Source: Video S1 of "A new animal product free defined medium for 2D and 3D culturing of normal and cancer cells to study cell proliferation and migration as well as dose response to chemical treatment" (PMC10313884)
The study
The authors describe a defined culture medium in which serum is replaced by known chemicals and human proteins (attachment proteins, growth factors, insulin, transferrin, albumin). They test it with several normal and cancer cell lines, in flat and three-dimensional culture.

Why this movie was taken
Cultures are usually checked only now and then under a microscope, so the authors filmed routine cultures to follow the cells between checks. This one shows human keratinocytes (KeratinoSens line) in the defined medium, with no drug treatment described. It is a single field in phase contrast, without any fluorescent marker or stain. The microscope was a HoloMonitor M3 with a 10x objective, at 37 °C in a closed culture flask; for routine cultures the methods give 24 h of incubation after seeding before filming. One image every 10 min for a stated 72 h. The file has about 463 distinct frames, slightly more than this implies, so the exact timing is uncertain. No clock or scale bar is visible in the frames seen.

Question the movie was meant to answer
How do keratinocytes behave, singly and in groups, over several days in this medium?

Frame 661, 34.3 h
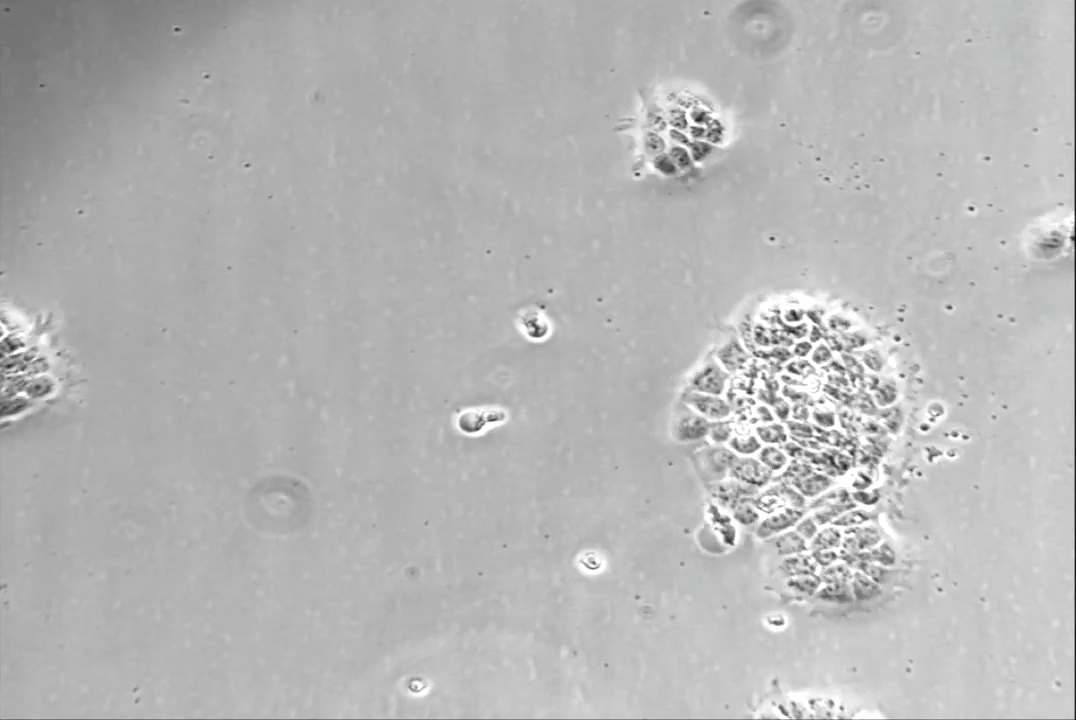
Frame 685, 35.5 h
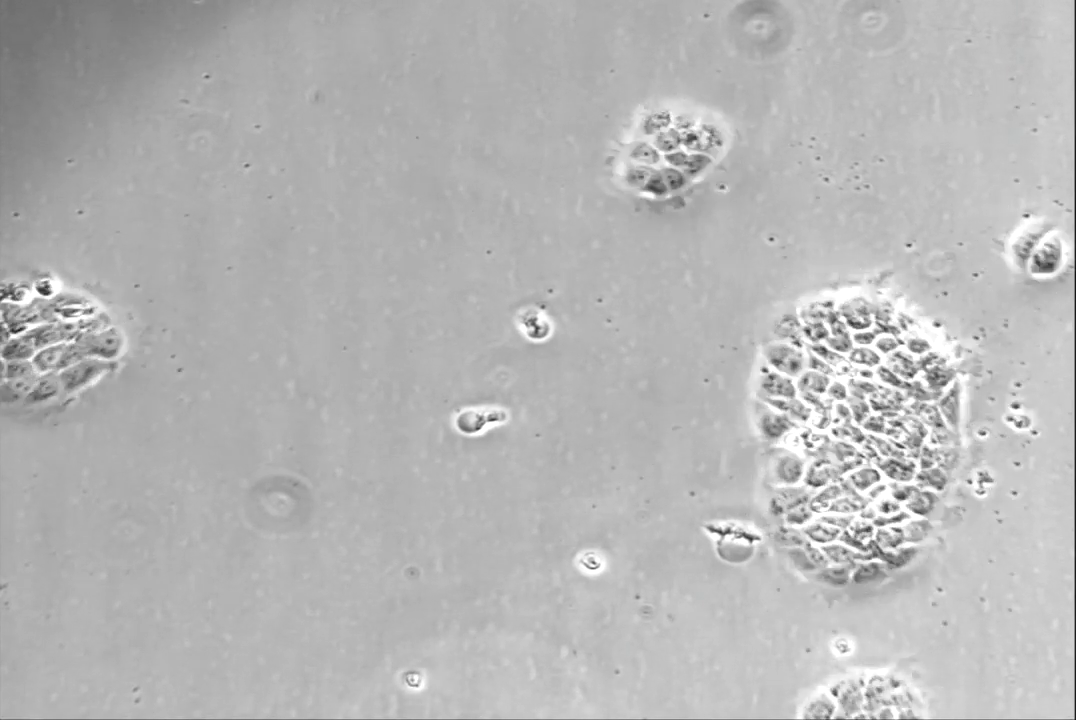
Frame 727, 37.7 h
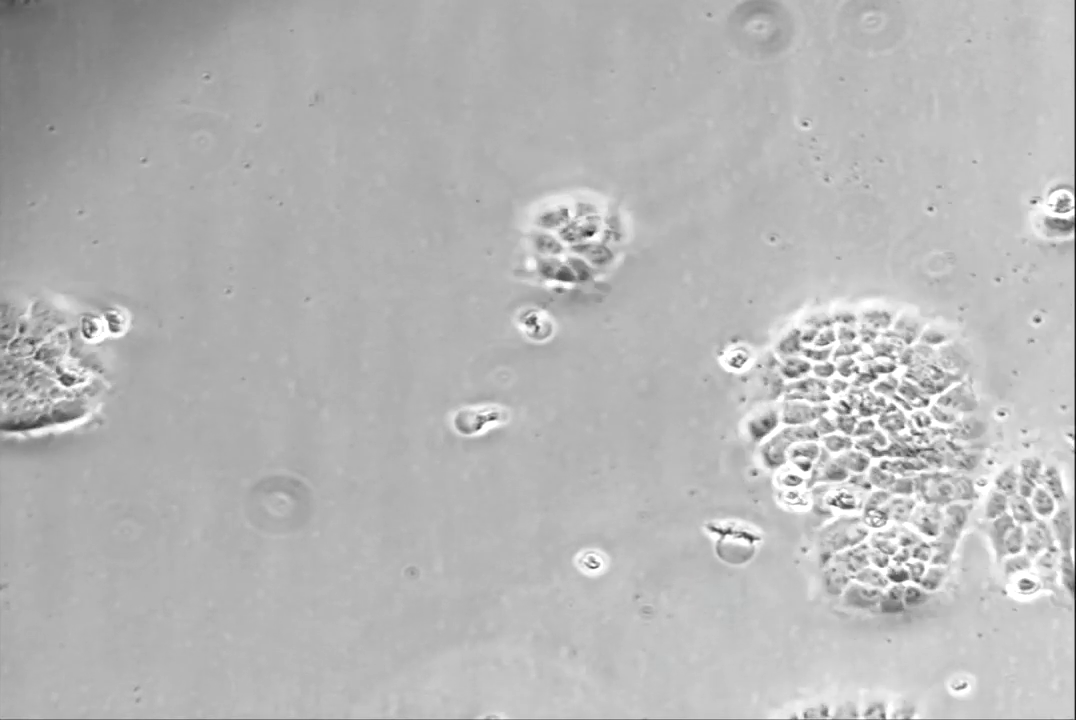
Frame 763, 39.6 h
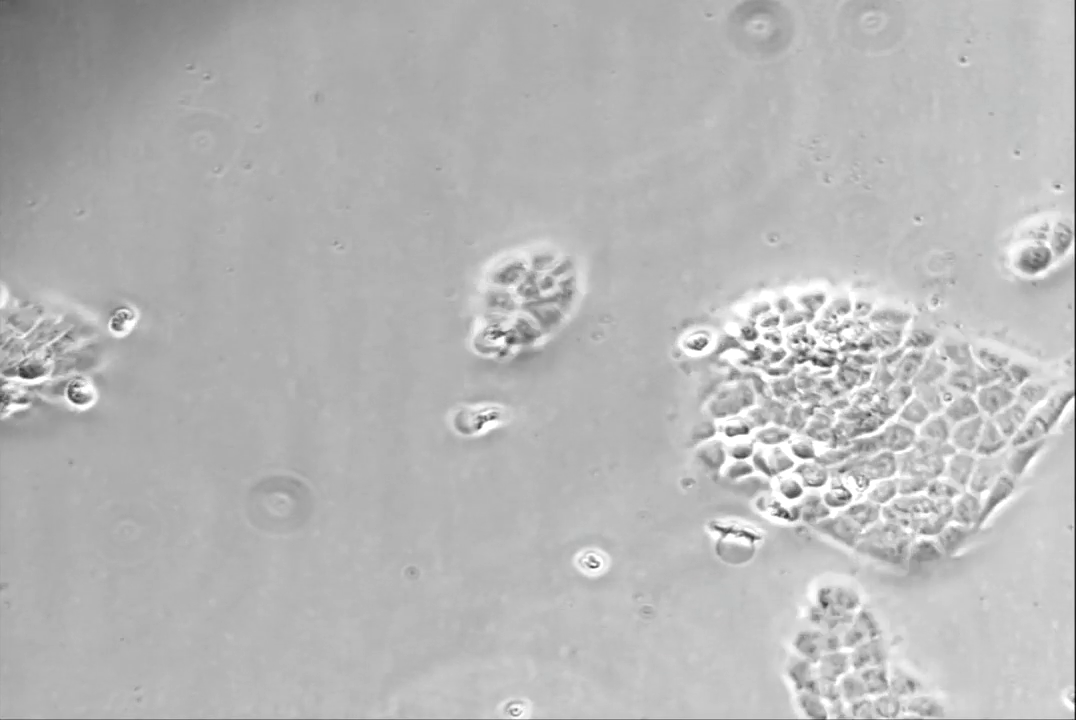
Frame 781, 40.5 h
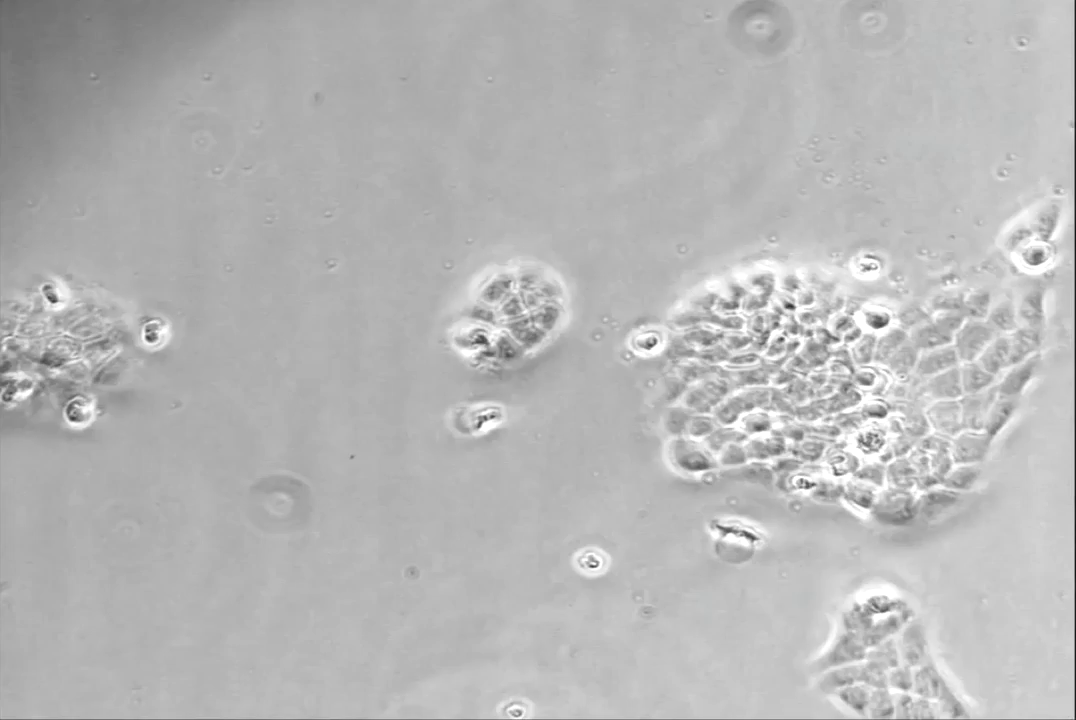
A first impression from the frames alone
Fixed puncta mark the former sites and tracks of departed islands, and become visible only hours later. Seen: from about 31 h a tight patch of small puncta lies where the far upper-right group sat until about 26 h, and more dots lie along its route to the large sheet. From about 49 h to the end, two compact patches in the upper left overlie the earlier positions of the four-cell island and the pair beside it. Many puncta stay fixed for hours. Little is visible there right after departure (28.8 h). Before leaving, these groups had dark spikes and dots around their margins (20-27 h). Known: migrating cells can leave membrane residues (retraction fibres, migrasomes), and keratinocytes deposit laminin-332-rich matrix tracks. Inference: the islands leave adhesive footprints, and the delay suggests that particles from the medium or dying cells later stick to them. Focus changes could explain the delayed visibility but not the match in position. The notes do not describe this match.

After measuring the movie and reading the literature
Departed skin cells leave particle-catching sticky footprints
In one movie of cultured human skin cells, the plastic where cell clusters had sat looked almost clean when they left, but particles landing there later stayed at least an hour in 48 of 349 cases, against 5 of 800 on plastic never visited, so patches of dots redraw the old positions.

What could not be tested comes first: no stain, no added beads and no second field exist, so the cause of stickiness and the identity of the particles are unknown. The claim covers one field of one keratinocyte line.

Keratinocytes here sit in small islands for about a day, then walk off to join larger sheets. Later, patches of fixed dots redraw where they had been. The match is real: among 324 new puncta, density rises from 2.8 per 10^4 px where cells did not sit early to 24.3 where they sat over 10 h, and is 1.5 on plastic never visited. Shifted maps rarely give this overlap (P=0.0024).

The dots are mostly not there at departure. After the four-cell island left at about 25 h, the site stayed nearly empty while a dust dot remained sharp, and averaging contrast at the 41 eventual positions found nothing. The pair site does show a weak early signal, so residues may contribute there. The early emptiness also has a plain component: almost no particles landed in the four-cell disc then. Defocus hides the exact onset, but more dots arrive one by one after focus returns. The upper-right site filled within hours, in focus, when debris was abundant.

The deciding test is what single particles do. My first count was inflated because part of its lookback was out of focus. With a stricter rule, 48 of 349 particles landing on former cell sites stayed at least an hour, against 5 of 800 on never-visited plastic. Early sites never crossed again kept 19 of 137. The four-cell disc kept 8 of 39 and its ring 1 of 83; the upper-right disc 3 of 24 against 0 of 65; the pair disc 4 of 21 against 0 of 19, weak alone. Landings were not denser on footprints, so a local rain of debris fails. Most landings on footprints still leave within an hour.

Keratinocytes are known to lay laminin-332 on their trails. The nearest paper opened shows HPV16 particles binding laminin-332 in keratinocyte matrix after the cells are removed. That makes laminin-332 the leading inference, not a finding. New here is the live capture of the culture's own particles at vacated sites, with retention counted.

In the passages read, the paper describes this movie only as cells dancing and grouping; Figs 1, 2 and 7 and the supplement add nothing. Five other movies could not test it.

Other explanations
(1) Membrane residues (retraction fibres, migrasomes) left at departure that become visible later: against, no contrast at 41 eventual positions at the four-cell site for hours in focus, stepwise staggered appearance; for, weak early contrast at the pair site (13 positions). 0.1 as main cause; they may still be the glue.
(2) Focus alone: against, dust dot equally sharp before and after, and new puncta arrive within sharp stretches. 0.01.
(3) More debris near cells: against, landing rate not higher on footprints and ring controls differ in retention. 0.02.
(4) Cells crossing later shed the dots: possible for the central and left fields; against as a general cause, 19/137 retained on early sites not re-crossed. 0.03.
(5) Apoptotic footprint: the islands left alive and joined others. <0.01.
(6) Microbial growth or precipitate: many dots arrive stepwise; not formally excluded. 0.02.
Within the best explanation, exposed plastic after loss of adsorbed protein rather than added matrix: about 0.15, not excluded.

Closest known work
Nearest: PMC4276933 (opened in passages; abstract): HPV16 particles bind laminin-332 in the matrix left by HaCaT keratinocytes removed with EDTA. Same: particles bind keratinocyte-left matrix. Different: virions added on purpose, cells stripped chemically, no migration history.
PMC3341393 (opened in passages): migrating normal keratinocytes deposit laminin-332 on their trails, and the matrix is strongly adhesive for cells. Different: antibody staining, no particles.
PMC12042775 (opened in passages): vesicles bind laminin, not fibronectin, through integrins. Different: no footprints.
PMC9091308 (opened in passages): tumour cells leave vesicle-rich hyaluronan trails. Different: vesicles come from the passing cell.
PMC12528690 (opened in passages): apoptotic cells leave substrate-bound vesicles. Different: cells here lived.
PMC8657402 (abstract only): keratinocyte laminin-332 footprints as a diagnostic assay. PMC9786993 (abstract only): migrasomes.
Left as new: live, label-free capture of the culture's own particles on sites that living islands vacated, with retention counted against never-visited plastic.

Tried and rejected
Focus as the cause. Stage drift: the dust dot stays within about 2-4 px. Residues faintly present at departure (none at the four-cell site, weak at the pair site, so only partly rejected). Local debris supply and later crossing. Frame duplication: none among stored frames. Own errors corrected: early masks counted puncta patches as cells (fixed); the first retention count had a lookback overlapping refocus and gave 123/510 vs 13/918, now replaced by the stricter 48/349 vs 5/800, nearly halving the footprint percentage. The upper-right site is later covered by a sheet and cannot be followed to the end.

